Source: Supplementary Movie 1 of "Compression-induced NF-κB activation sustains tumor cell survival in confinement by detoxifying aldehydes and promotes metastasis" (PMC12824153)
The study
The authors study how human lung cancer cells cope with tight spaces such as capillaries, and test the role of ALDH1B1, an enzyme that detoxifies aldehydes, by depleting it with short hairpin RNA and comparing the cells with controls.

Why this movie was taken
It is the control for the microchannel assay. A549 human lung adenocarcinoma cells expressing EGFP (green, marks the cells) and a non-targeting hairpin (shNT) were stained with DAPI, put into the inlet of a PDMS device and given 24 h to load. The device has channels 10 µm high with constrictions 8 µm wide. DAPI (blue) reports cells that have lost membrane integrity, which the authors count as dead. It is a single view, with fluorescence over a transmitted-light image in which the channel walls show as parallel lines. Images were taken every 30 min for over 48 h; the exact time span of this file is not stated. No clock or scale bar is visible.

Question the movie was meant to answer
What do control cells do in the narrow channels over time, and do any of them become DAPI-positive there?

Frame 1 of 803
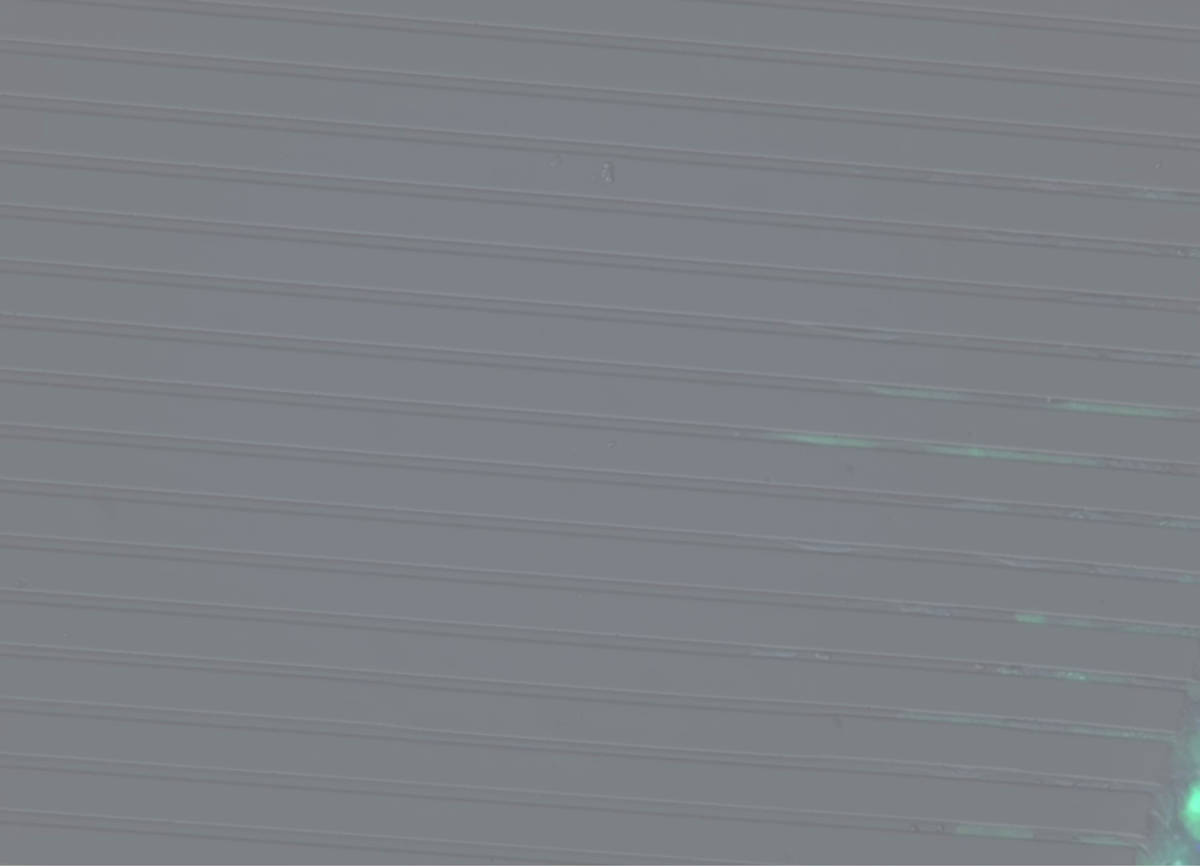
These A549 carcinoma cells are working their way out of a crowded inlet into channels that force them into a capillary-like shape. A spread or rounded A549 cell is wider than the 8 µm constrictions, so to enter it must elongate, usually by pushing actin forward, contracting its rear with myosin and squeezing its nucleus, the stiffest part. In other confined cells, this squeezing can strain the nuclear envelope, DNA and plasma membrane. The non-targeting hairpin should leave ALDH1B1, a mitochondrial aldehyde-detoxifying enzyme, at its normal level, so this movie sets the baseline for survival under confinement. Intact membranes largely keep DAPI out, so a strong nuclear signal would mark a cell whose membrane has failed.

At the start, after loading, cells have already entered many channels, but they sit mostly near the inlet while the deeper stretches look empty. EGFP fills slender bodies stretched along the channel axis, several in single file, as expected of cells moulded by the walls. EGFP varies widely, and some cells are visible mainly by their outlines, so dim cells need not be dying. A dense EGFP-positive group remains in the inlet. A few channel cells carry a faint DAPI-like tint, but none shows a distinct, bright nucleus, so I would not call any of them dead yet. One frame cannot show which cells are migrating.

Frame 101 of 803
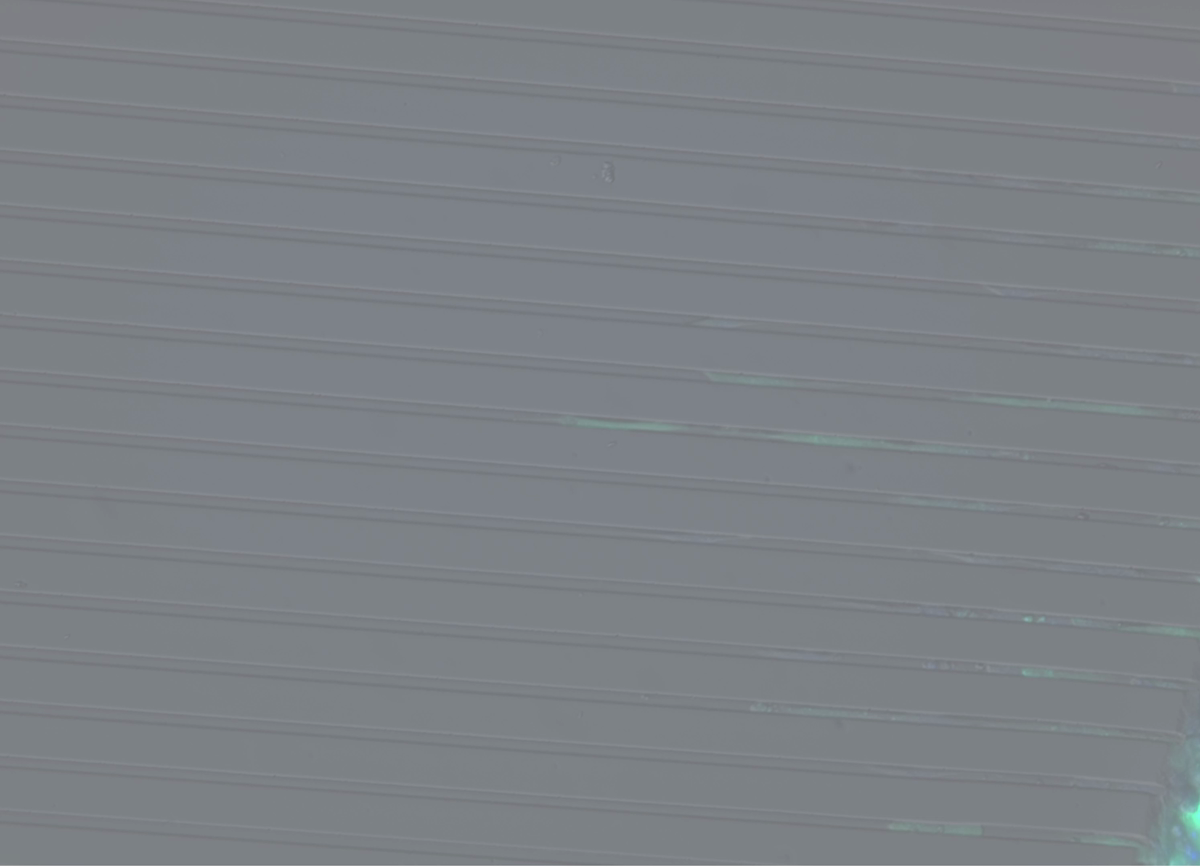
The control cells are actively crawling into the channels, and most of the EGFP-positive ones stay elongated and intact as they go. The leader has advanced more than two body lengths past its starting position, and its follower trails by a growing gap, so the leader is not simply being pushed. Cells in other channels advance by different amounts, some barely at all, which argues against a shared flow carrying them. Traction against the walls, driven by actin and myosin, probably powers this movement.

Two compact EGFP-positive cells nearer the inlet fare worse. A dim stretch separates them from the start, so they are probably neighbours rather than fresh daughters. The front one blebs and then loses most of its EGFP within about one image interval; the rear one breaks into bright beads. Abrupt EGFP loss fits a leaking membrane, so both are probably dying, although neither shows a bright DAPI-positive nucleus. Faint DAPI-like patches nearby sit as smooth ovals inside dim cells, which fits weak staining of intact nuclei better than debris. Clearer DAPI-positive spots have appeared in the inlet, so some membranes probably fail outside the narrow channels.

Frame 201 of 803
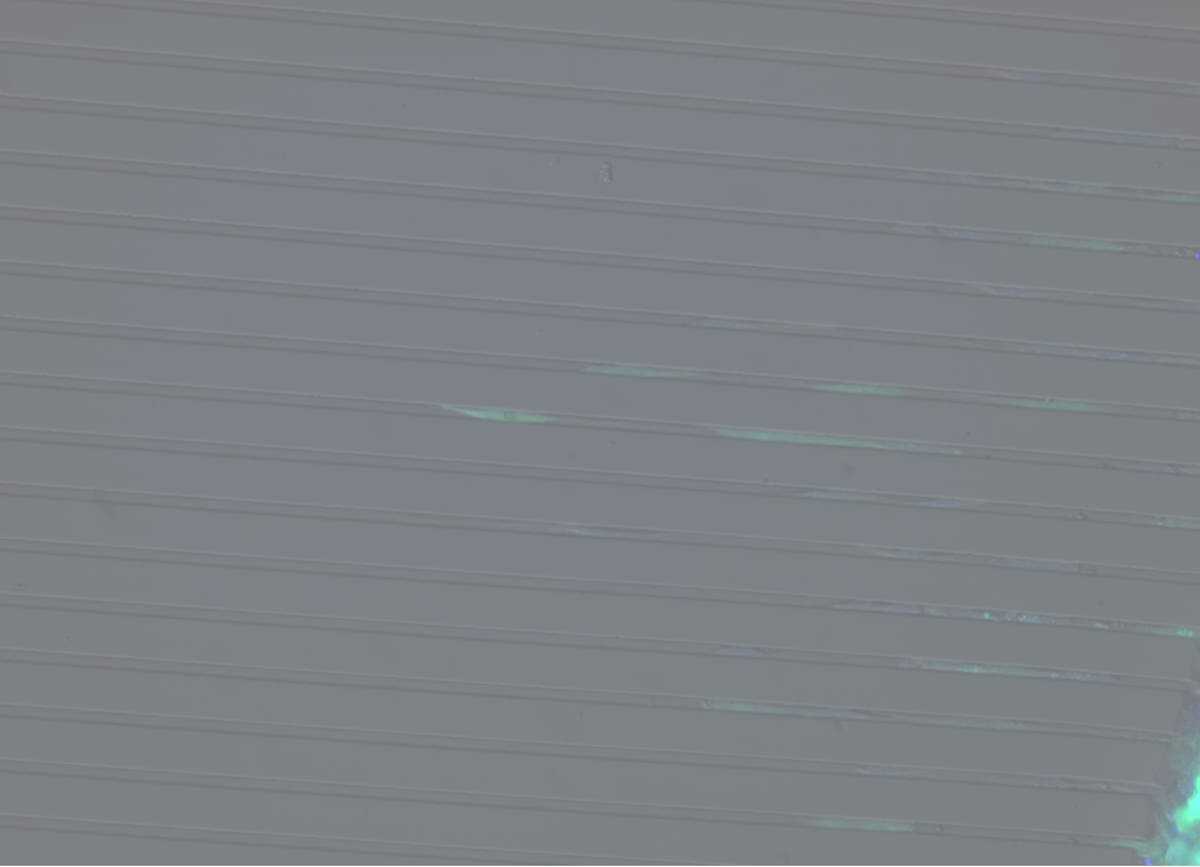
The control cells continue to migrate deeper at cell-specific speeds, and most of them stay intact while confined. The leader advances by about a body length, in uneven steps, and its gap to the follower widens again. The follower advances less, its front tapering ahead of a long tail, as if its front protrudes faster than its rear can retract. In the neighbouring channel, one long EGFP-positive stretch resolves into two bodies moving inward. These are probably two cells in single file letting go of each other, although a division cannot be excluded.

Near the inlet, a compact cell first tightens and then stretches into a spindle with a bright core. Rounding up was therefore reversible for this cell, and compactness alone does not mean death. The beaded material in the next channel never regains a cell shape and now lies among faint DAPI-like specks, which favours fragmentation. A sharper DAPI-positive spot at the inlet-side edge of another channel is a possible dead cell in confinement. DAPI-positive spots also persist in the inlet, so confinement cannot explain every death.

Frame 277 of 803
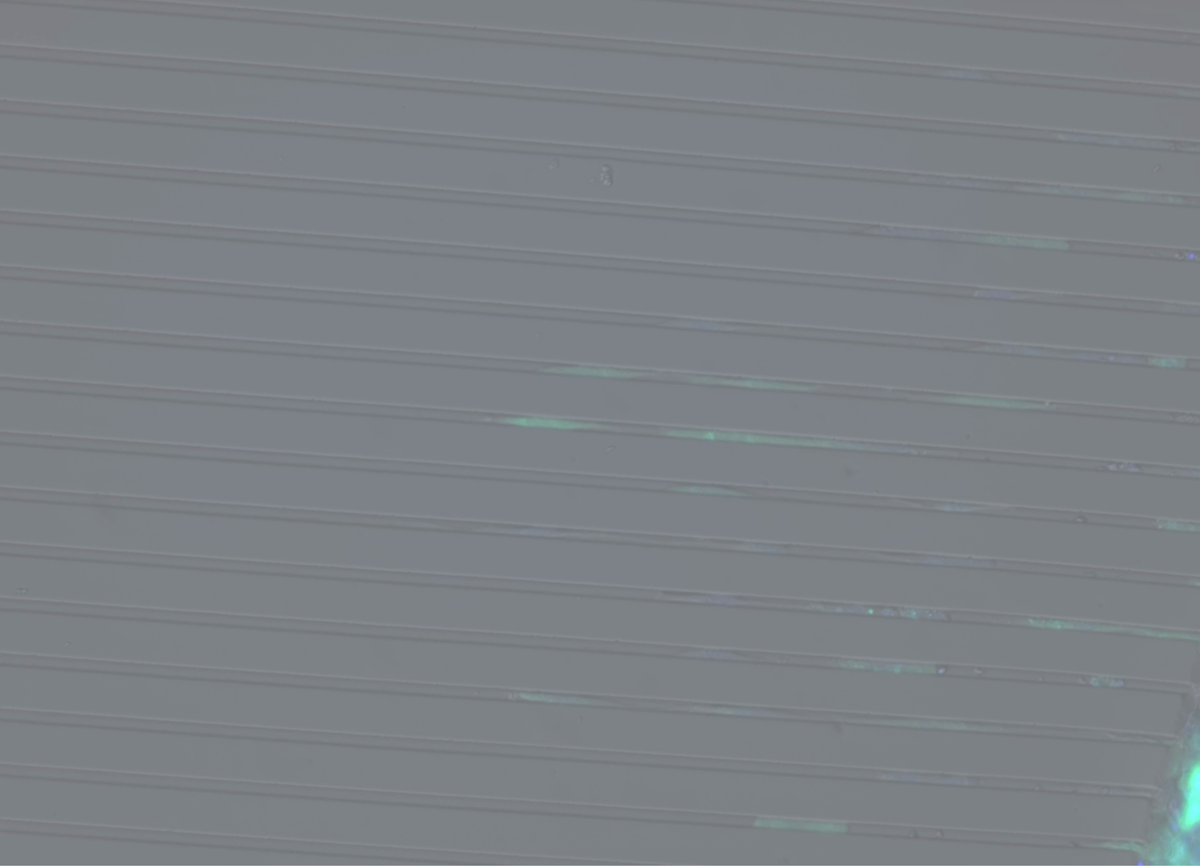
Migration in the control cells is now mixed, with some advancing quickly while the leader backs up. The leader draws in its front, shortens and ends nearer the inlet. Its follower keeps advancing, so their gap narrows. Opposite movements in one channel argue again for self-propulsion over flow, and the reversal probably reflects collapse of the leader's protrusion and repolarisation. In a lower channel, another EGFP-positive cell moves inward by more than two body lengths without losing its shape.

The beads advance together among dim cells that have their own outlines and faint oval nuclei, so living neighbours may be carrying the fragments, although passive pushing remains possible. One channel over, the recovered spindle moves deeper, while a cell behind it contracts into a grainy clump that stays put. It keeps its EGFP and shows only weak DAPI at one edge, as a dying cell with a still-closed membrane might.

In the leader's channel nearer the inlet, a dim spindle with a smooth, faintly stained nucleus shortens, turns grainy and becomes a compact body with two bright specks, probably an early death in confinement. The DAPI-positive spot at the channel edge persists without moving.

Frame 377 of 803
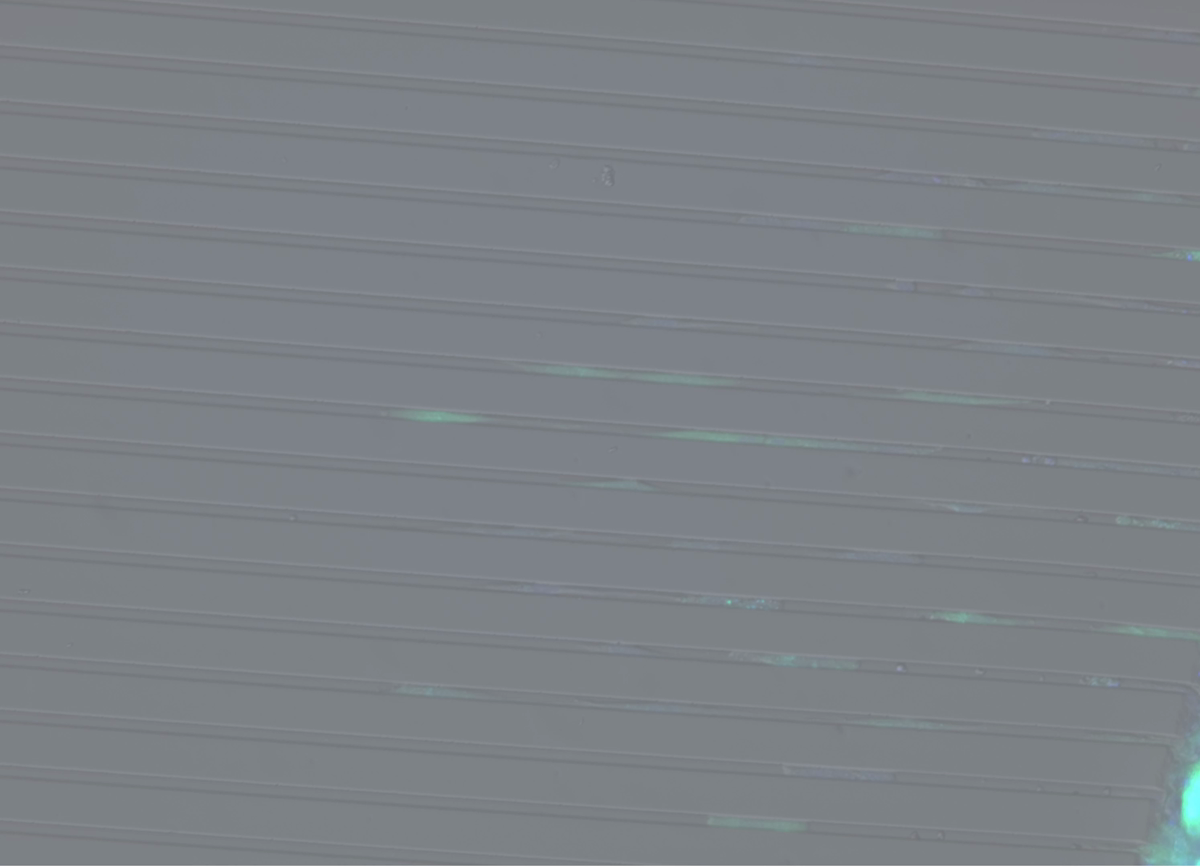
A control cell divides inside its channel, so confinement does not block its mitosis. In an upper channel, a dim spindle shortens and its faint DAPI signal condenses into a bar across the channel near frame 339, probably a metaphase plate. One image later, two smaller nuclei sit in two bodies, which both crawl inward in single file. Other cancer cells in narrow channels likewise divide while elongated (PMC4872764). The signal brightens only modestly at the bar and then fades, so faint nuclear DAPI belongs to living cells here.

The leader's retreat proves temporary. It gains more than a body length, while its follower barely shifts, so the gap reopens. In the neighbouring channel, the rear cell catches up until the two bodies almost merge, so single-file cells can separate and meet again.

The beads move inward with their dim cells, well clear of the EGFP-positive cell behind, which favours carriage by living neighbours. The compact body with two specks also moves inward with a dim cell close behind, probably pushed. The grainy clump still hasn't moved. At the inlet, a strand reaching into the lowest channel has largely withdrawn, so entry can be abandoned. An EGFP-positive signal now occupies the channel edge where the DAPI spot lay, leaving that death uncertain.

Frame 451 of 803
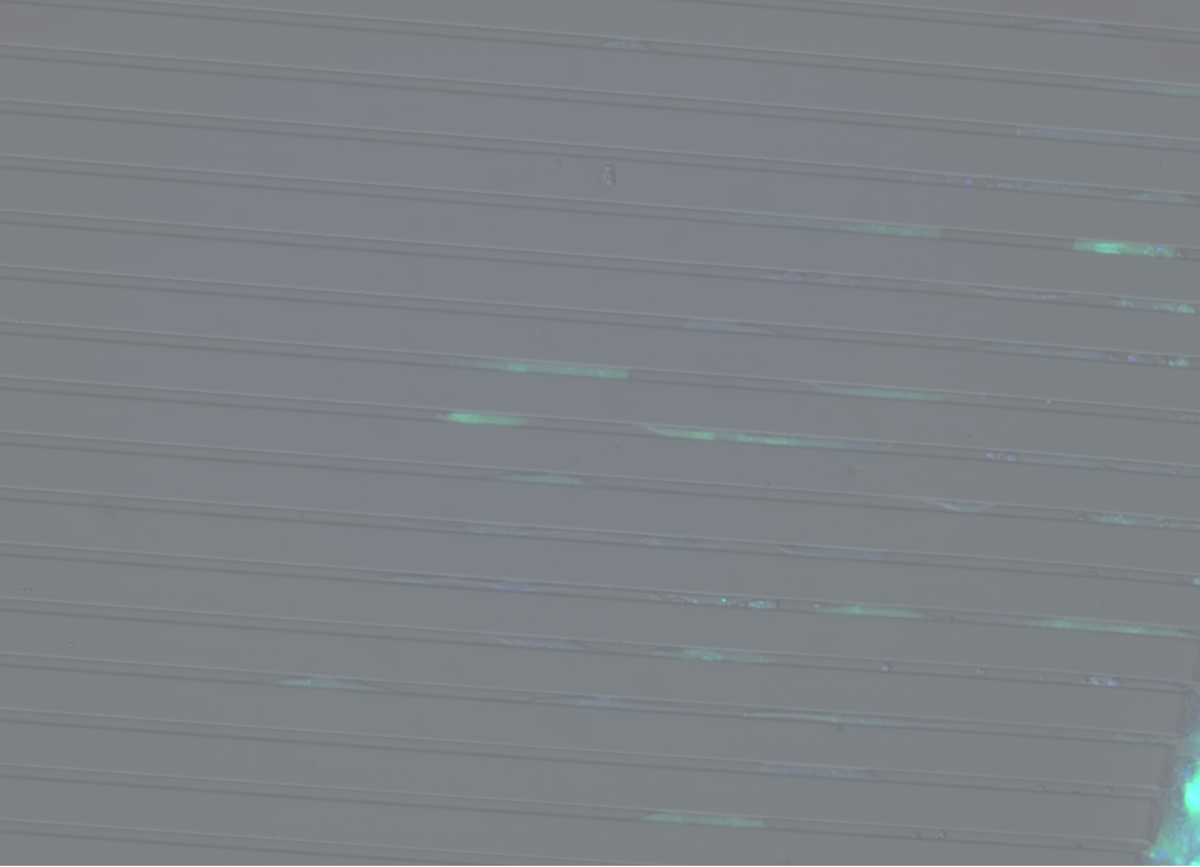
The control cells keep migrating without settling on one direction, and more enter from the inlet side. The leader briefly creeps deeper, then backs up in uneven steps. This second reversal suggests its polarity is unstable in the channel, probably as front protrusion and rear contractility switch dominance. Its follower first draws in its front, then extends a tapered one again. In the neighbouring channel, the pair closes into one compact line that moves inward; two EGFP-bright cores persist, so these are still two cells in contact.

A strongly EGFP-positive cell crawls in near the inlet with small DAPI-positive specks at its rear. The earlier edge spot may therefore be debris or engulfed material rather than a dead cell.

Another channel gives a firmer death candidate. A dim cell collapses into a compact, grainy body with a condensed DAPI-positive spot, beside detached EGFP-positive beads. A second dim cell just deeper then backs toward the inlet with the body keeping ahead of it, as if shoved, so a dying cell need not stay still.

The dim cell carrying the earlier beads stalls, turns back and shortens while the EGFP-positive cell behind closes in.

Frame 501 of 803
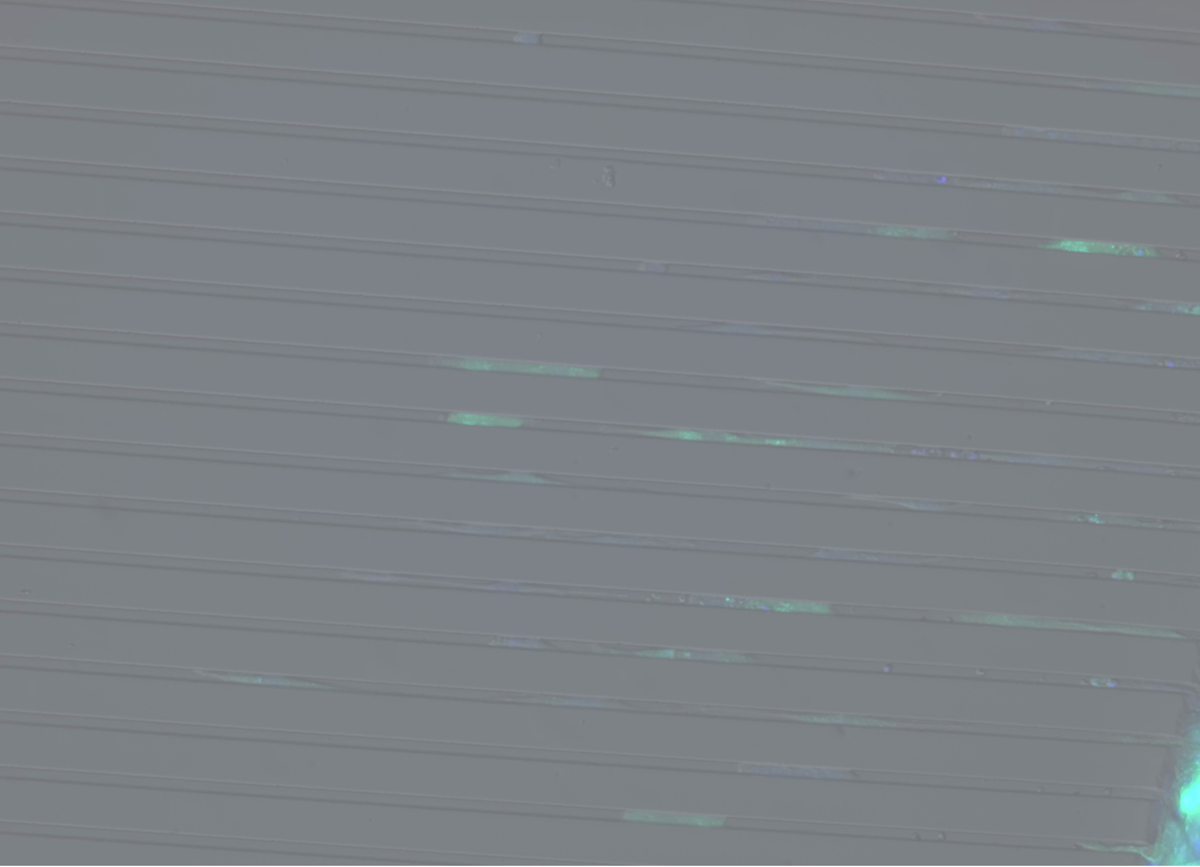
Some control cells now appear to die in the channels, although most keep moving. The dim cell carrying the beads shortens as the EGFP-positive cell behind runs up against it, and its faint nucleus condenses into a sharp DAPI-positive spot. The EGFP-positive cell then moves inward with this body at its front, so it is probably pushing a dying neighbour; the crowding need not have caused the death. In a lower channel, two dim cells meet in single file, and the front one turns grainy as its nucleus brightens. In the uppermost channel, the deepest dim cell stops after a long run and shortens sharply, but its DAPI signal is still faint.

In another upper channel, a DAPI-positive spot at a dim cell's rear brightens while moving with it, which fits attached remains. The grainy body formed earlier is still being shifted toward the inlet ahead of a backing dim cell.

Elsewhere, the leader has stopped backing up and holds its place, while the pair in the neighbouring channel keeps advancing. The strongly EGFP-positive cell carries its DAPI-positive specks inward, which favours attached or engulfed material over its own nucleus. At the inlet, an EGFP-positive process again reaches into the lowest channel, probably as actin polymerisation renews the protrusion.

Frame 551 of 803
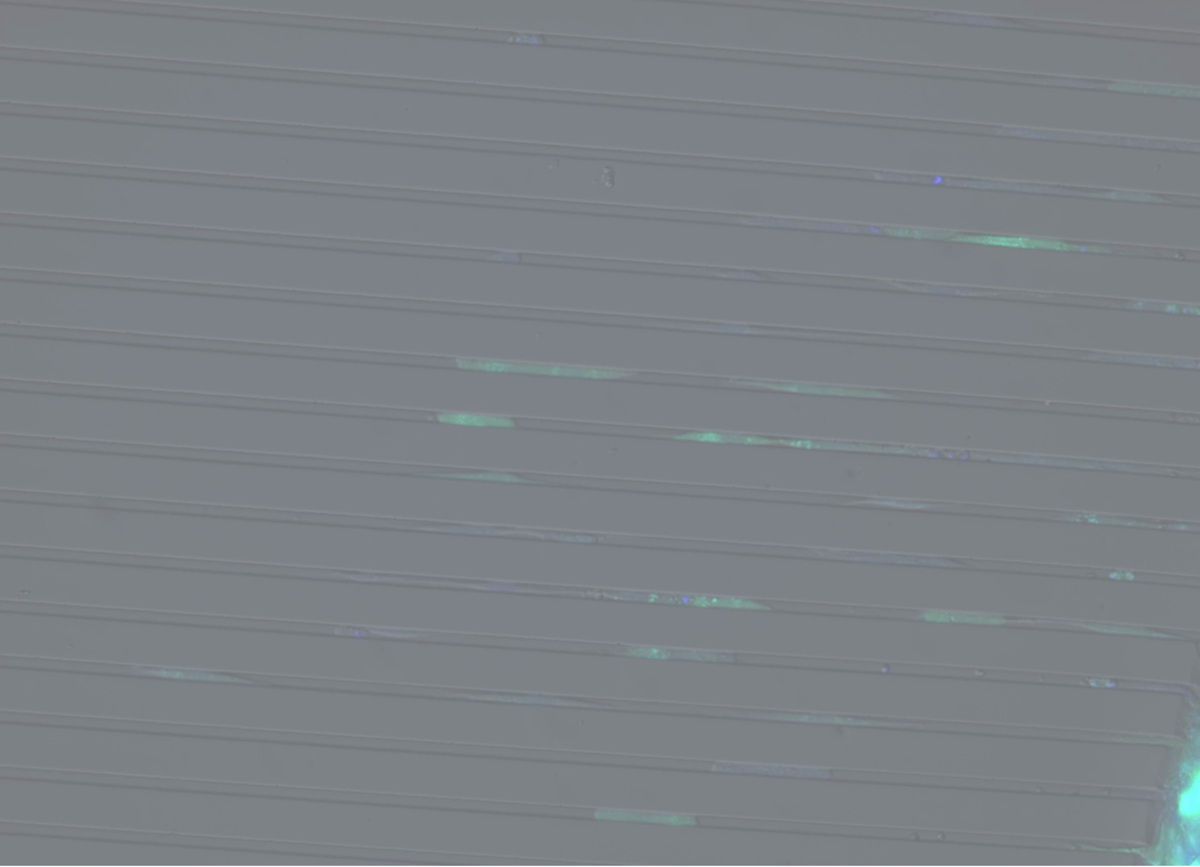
Control cells both die and divide in the channels here. In the uppermost channel, the dim cell that stopped does not move on; it turns grainy and its DAPI signal rises from a faint tint to a compact spot, a death in confinement by the assay's own criterion. Farther down, another dim, EGFP-positive cell shortens, becomes grainy and gains a small DAPI-positive spot.

In an upper channel, a dim cell's faint nucleus instead condenses and one image later lies as two nuclei in line, which fits mitosis. Just behind it, a separate, brighter DAPI-positive spot appears.

The condensed lower-channel cell travels inward by several of its own lengths with a smooth dim spindle at its back, so a living cell is probably pushing a corpse and movement alone does not prove life. A tinted cell in an upper channel advances about as far with no condensed nucleus, as a living cell would. The beads and the brightening dead nucleus likewise move inward ahead of their EGFP-positive neighbour.

The leader inches deeper while its follower draws back its front, widening their gap. The strongly EGFP-positive cell stretches into a spindle and nearly reaches the cell ahead. A long EGFP-positive stretch resolves into two bodies, probably single-file cells separating.

